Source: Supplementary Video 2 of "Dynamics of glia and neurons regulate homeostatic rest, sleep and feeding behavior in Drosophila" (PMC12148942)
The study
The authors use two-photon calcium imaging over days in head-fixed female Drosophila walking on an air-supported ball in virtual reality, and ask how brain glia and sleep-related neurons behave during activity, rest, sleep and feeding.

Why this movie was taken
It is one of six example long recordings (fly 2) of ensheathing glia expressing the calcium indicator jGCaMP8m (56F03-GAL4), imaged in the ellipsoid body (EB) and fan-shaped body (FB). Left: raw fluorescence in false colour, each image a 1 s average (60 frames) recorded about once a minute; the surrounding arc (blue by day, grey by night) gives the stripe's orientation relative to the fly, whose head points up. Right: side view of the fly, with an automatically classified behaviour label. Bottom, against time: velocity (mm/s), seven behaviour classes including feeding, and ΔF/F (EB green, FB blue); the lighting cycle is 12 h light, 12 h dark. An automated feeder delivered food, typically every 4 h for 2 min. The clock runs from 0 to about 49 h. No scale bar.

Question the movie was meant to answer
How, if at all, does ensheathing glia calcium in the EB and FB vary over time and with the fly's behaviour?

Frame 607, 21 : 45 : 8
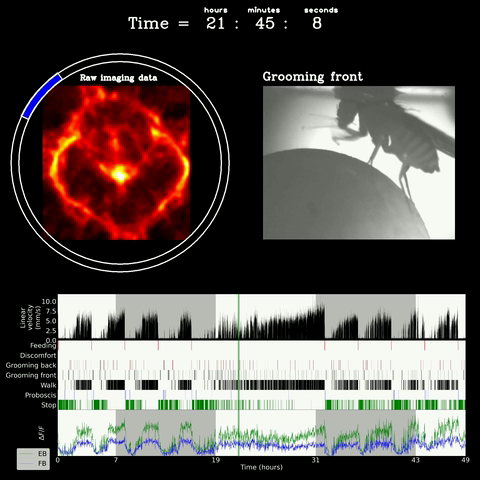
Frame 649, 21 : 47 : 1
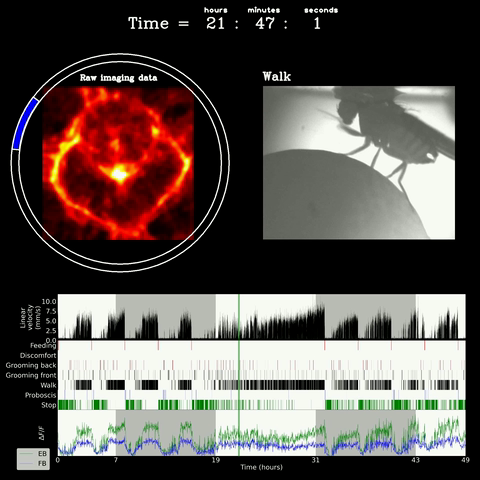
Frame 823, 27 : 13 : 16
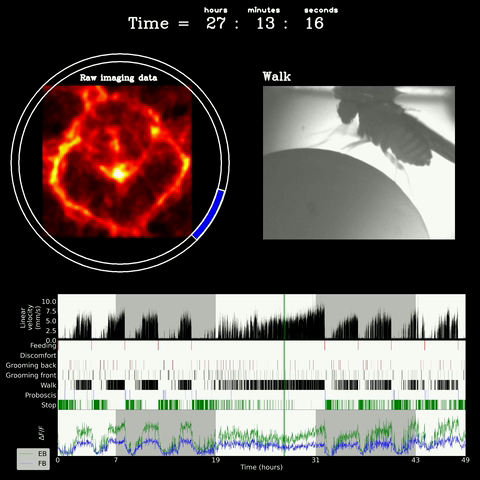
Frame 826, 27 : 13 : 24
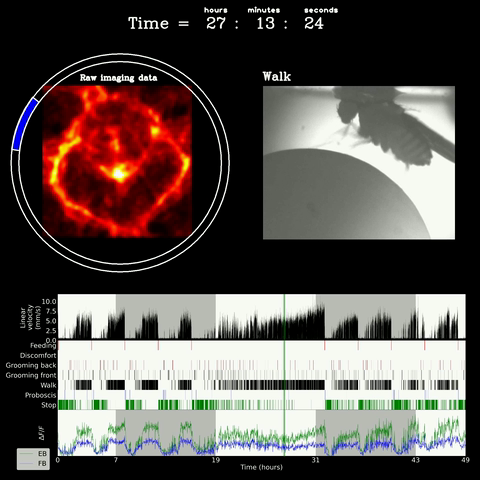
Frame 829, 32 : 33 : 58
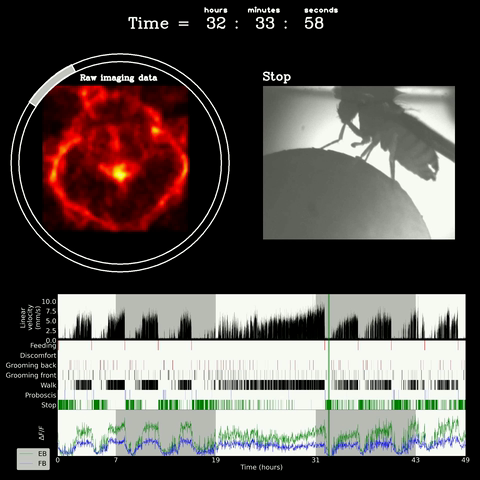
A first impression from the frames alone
Glial calcium uncouples from walking during the long fast: EB signal drifts down while walking becomes more continuous and faster. In the plot, no meal is marked from about 16 to 32 h. After about 22 h, walking bouts merge and peak velocity creeps up, yet EB ΔF/F is level and then drifts lower, with a smaller drift in the FB. The EB plateau also looks lower than its peaks in the shorter fed cycles before it, despite similar or faster walking, and rises again only toward 31–32 h. A plain running total of waking activity should keep climbing. A leaky integrator would explain a plateau, but not a fall as its drive grows. Inference: fasting may dampen glial calcium, clearance may adapt, time of day may set the gain, or the drive may be nutrient turnover rather than locomotion. Bleaching is unlikely because later values are higher.

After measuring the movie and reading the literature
Glial signal sags while a hungry fly walks
In one fly, during one 16-hour gap between meals, the plotted calcium signal of its brain glia sagged for several hours while it walked more and faster, then recovered before the next meal; the authors plot the same recording, and the cause, hunger or slow drift of the signal, cannot be told from it.

What cannot be tested comes first: there is no reference fluorophore, no axial position, and no second fast longer than 8 h in the movies opened. The cause of what follows is therefore open.

Ensheathing glia calcium in this fly normally rises when it walks and falls when it rests. In its single 16 h gap between meals this breaks in the plotted trace. EB falls from 20.8 plot pixels at 22-24 h to 17.1 at 26-28 h and FB from 11.7 to 9.0, while walking becomes denser and faster. EB-walk correlation goes from +0.88 in fed cycles to -0.59. A leaky integrator with fixed bounds predicts 26.8 for that EB value. The observation stands, as one event in one fly. Two results qualify it: my raw-image measurement of the upper disc shows no fall between 21.7 and 27.2 h (61.3, 61.0), and Supplementary Fig. S3d, the same recording, shows only a shallow EB dip followed by a climb to about the fed maximum. The region identity in my ROIs is uncertain.

Is it hunger? Fly 4, the only other movie with a long gap, shows a rise, not a fall (0 of 1; EB +0.65 px/h). That gap is 7 h, and the main fly's steep fall starts about 8 h after its meal, so this does not settle it. In S20b two other flies rise or plateau and one, at 8.5 h, has at most a mild FB sag. EB recovers when the fly has fasted longest. These weigh against a simple fasting effect.

Slow drift of the signal scale is the better account. Large negative residuals occur without fasting: -0.52 of the signal range in fly 5 and -0.41 in fly 6 at their ends. The fixed model misses fed periods of this fly in both directions. FB undershoots its earlier rest level after the meal (by eye). In the 71 h recording amplitude shrank before the fast. Against drift: the fast residual, -0.54, is the most negative of all six movies, and the same fly when fed reaches only -0.28; lateral displacement was small at the dip; EB and FB diverge late, which one gain cannot explain.

The authors show this fast in S3d, S20b and S21d. S20b draws a flat plateau through it; S21d lets the upper bound sag, which the Methods justify by bleaching, circadian modulation or phototoxicity. Their text says saturation after 2 h. The nearest outside paper opened, PMC7426065, reports increased EB neuron activity after starvation, not glial calcium.

I put saturation plus slow drift at 60%, adaptation 13%, fasting 12%, circadian gain 10%, other 5%.

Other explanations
Fasting damps glial calcium, about 12%. For: timing, and the largest residual of six movies. Against: EB recovers when hunger is greatest; fly 4 shows no fall in 7 h; S20b flies 1 and 3 rise or plateau, fly 4 there (8.5 h) shows at most a mild FB sag.
Adaptation or clearance during long walking, about 13%. For: follows hours of walking. Against: EB follows velocity again at 28-32 h (correlation +0.56).
Circadian gain, about 10%. Paper reports EG activity higher by day and rising over the day, opposite to the fall; could aid the late rise.
Focus or displacement, part of the drift account and weak alone: image margins shift 0-2 px by 27 h and 6-8 px only at 32.6 h; correlation with reference 0.986, 0.984, 0.964 at 21.7, 27.2, 32.6 h. Axial shift untestable here.
Monotonic bleaching alone, under 5%: later values are higher.
Plain running total of waking: excluded. Fixed-bound leaky integrator: rejected on this trace, but it also misses fed periods (34-36 h: predicted 25.4, observed 19.9; 46-48 h: 24.5 against 29.5).

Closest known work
PMC12148942 (source, opened): same recording plotted; food deprivation gives a rise then saturation. Left over: the text read does not describe the dip or its end.
PMC7426065 (opened, passages): starvation suppresses sleep without rebound, and 24 h starvation raises R4 ellipsoid-body neuron activity (CaLexA). Same: starvation and the EB. Differs: neurons, endpoint reporter, opposite sign, no glial calcium in the passages read.
Openings only, not opened: PMC7089559 (diet and sleep intensity), PMC10849968 (glial transcripts, homeostat and clock), PMC9270026 (R5 circadian calcium), PMC3868892 (astrocytes activated by low glucose). Four searches found no paper on fasting damping fly ensheathing-glia calcium; the search was limited.

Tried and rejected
Leaky integrators on walk, not-stop and velocity: none predicts the sag. Raw-image ROIs: lower lobe falls, upper disc does not. Rest floor from the movie plot: unusable because of clipping. The first cross-movie residual script crashed; repaired and completed for all six movies. Fly 1's EB is readable in only 58% of columns and fly 6's model fit is poor (r about 0.45), so those two controls are weak.

